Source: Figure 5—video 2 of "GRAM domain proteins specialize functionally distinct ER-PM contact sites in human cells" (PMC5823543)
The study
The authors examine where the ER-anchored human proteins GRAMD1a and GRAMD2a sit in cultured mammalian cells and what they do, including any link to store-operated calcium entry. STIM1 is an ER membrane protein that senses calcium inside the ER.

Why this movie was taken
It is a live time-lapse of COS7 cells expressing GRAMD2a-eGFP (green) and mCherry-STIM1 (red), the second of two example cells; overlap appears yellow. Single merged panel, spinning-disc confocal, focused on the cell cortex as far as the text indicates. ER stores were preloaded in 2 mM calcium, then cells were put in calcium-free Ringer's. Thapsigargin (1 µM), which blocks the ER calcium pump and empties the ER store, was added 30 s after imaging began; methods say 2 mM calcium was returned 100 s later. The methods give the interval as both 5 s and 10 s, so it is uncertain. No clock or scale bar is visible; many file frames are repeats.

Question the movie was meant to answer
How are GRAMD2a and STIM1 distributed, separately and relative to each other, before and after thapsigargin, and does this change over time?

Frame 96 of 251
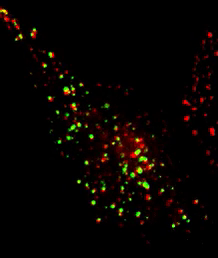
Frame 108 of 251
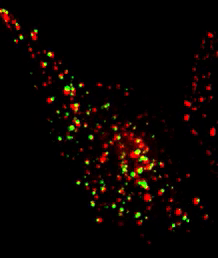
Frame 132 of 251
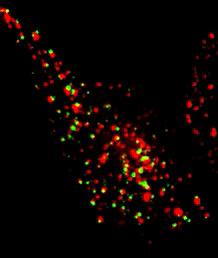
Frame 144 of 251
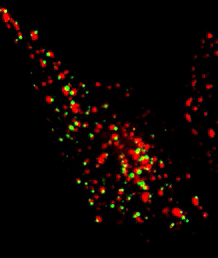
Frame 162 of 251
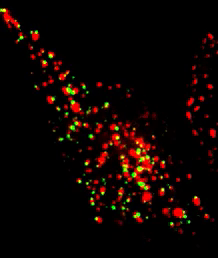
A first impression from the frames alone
STIM1 first appears over GRAMD2a patches, then grows out of one side into an adjoining domain. Frames show: at frames 84-93 STIM1 rises largely over existing GRAMD2a patches (mixed signal on top of them). By frames 108-144 the same sites mostly consist of a large STIM1 punctum with a smaller GRAMD2a spot on its edge. Offsets point in different directions at different sites, so a single channel shift does not explain them. Established: both proteins are ER-anchored and bind plasma-membrane lipids. Inference: GRAMD2a marks the site where STIM1 is first captured, but an Orai-bound STIM1 domain then sorts away from GRAMD2a, by lipid preference, gap width or crowding. The background leads one to expect either co-localization or separate sites, not overlap followed by sorting.

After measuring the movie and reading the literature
STIM1 lands on GRAMD2a patches, then builds beside them
When the cell's internal calcium store is emptied, the calcium sensor STIM1 first gathers on many GRAMD2a patches and then builds up beside them, a sequence the authors themselves report and plot.

STIM1 and GRAMD2a both sit in the ER and both reach for the plasma membrane. The question was whether STIM1, on store depletion, first lands on existing GRAMD2a patches and then separates to one side.

Two limits come first. Nothing in the movies tests why the proteins separate. And the STIM1 centroid shifts no more at GRAMD2a patches (1.95 and 1.90 pixels) than at STIM1 puncta without GRAMD2a (2.27 and 2.18 pixels, few puncta). So later addition beside the patch is as plausible as STIM1 moving out of it.

The sequence itself is real in both cells available. In the main cell, red on the patches reaches 116 by frame 94, against 27 at shifted positions. The nearest STIM1 peak lies a median 1.05 pixels from the patch at frame 88 (null 7.3) and 3.25 pixels at frame 184. The patch centre fills before the side in 27 of 32 usable patches here and 52 of 71 in the second cell, Figure 5 video 1. Pseudo-patches beside GRAMD2a-free STIM1 puncta give 12 of 33 and 20 of 50, so the order is not made by the alignment. Directions are scattered, which excludes a channel shift, and unsaturated patches also separate. By eye the second cell is clear.

It is not universal. Of patches starting under 1 pixel, 9 of 26 and 46 of 82 end beyond 2 pixels, while 5 and 16 stay concentric. In the second cell 77 of 158 aligned patches show no sizeable late rise at the centre and could not be ordered.

The source paper reports the finding outright: STIM1 first co-localizes with GRAMD2a, then resolves from it while spatially linked. Figure 5C and its supplement plot the sequence. In 12 cells STIM1 overlap with GRAMD2a peaks at 77% and falls to 36%. Figure 5D places both over shared ER, and the Discussion proposes microdomains within contacts. STIM1 without its lipid-binding tail covers 16% of GRAMD2a, against 81% for STIM1, which favours lipid-dependent capture but not any particular sorting step. A later paper describes STIM1 rings around another tether, E-Syt1, a related but different arrangement.

So the observation is sound and already published with these movies. What is added is only per-patch statistics and a control.

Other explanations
1. STIM1 nucleates at the patch or its edge, blur makes it look overlapped, and later STIM1 is simply added beside it with no active sorting. For: the STIM1 centroid shifts as much at GRAMD2a-free puncta; added red is slightly off-centre from onset (+0.3 to +1.0 px). Against: pseudo-patches at 2.5 px do not reproduce the order, and in video 1 added red at the centre falls from 37 to 16 while the side rises to 128. About 35%; it differs from the best explanation in mechanism only.
2. Channel misregistration, drift or delay: scattered directions and drift of at most 1.6 px exclude it as the cause; under 3%.
3. Alignment bias (axis chosen from the final STIM1 side): tested with pseudo-patches, which lean the other way, 18 side first to 12 centre first and 28 to 20; under 5%.
4. Display saturation: unsaturated patches separate too, though only 10 and 32 of them; about 5%.
5. Green bleed-through produces early overlap: some red before thapsigargin may be bleed-through (red/green ratio at bright green, 5th percentile 0.07 and 0.25), but green stays steady while red on patches rises; about 5%.
6. GRAMD2a moves away from STIM1: 0.7 +/- 0.4 px (main) and 1.3 +/- 0.2 px (video 1) relative to neighbours, biased by the axis definition; a partial contribution about 30%.

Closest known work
PMC5823543 (the source; opened): same cells and sequence, with line scans, overlap over time and the microdomain reading. Left as new: only per-patch statistics (order, direction, unsaturated subset, GRAMD2a-free control). PMC6408583 (opened in part): E-Syt1 rearranges STIM1 and ER into rings around E-Syt1 puncta during calcium influx; also two proteins in separate parts of one contact, but a different tether, a ring not a side, and a different trigger. PMC10445746 (search opening only): a PI(4,5)P2 sensor at E-Syt3-rich junctions; a lead only.

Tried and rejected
Channel shift and drift; saturation; chance proximity with shifted nulls; alignment bias with GRAMD2a-free pseudo-patches; repeated frames, one image per acquisition; crosstalk subtraction left the pattern in place. GRAMD2a patch area: no consistent change. Extra STIM1 movement at patches: not found.

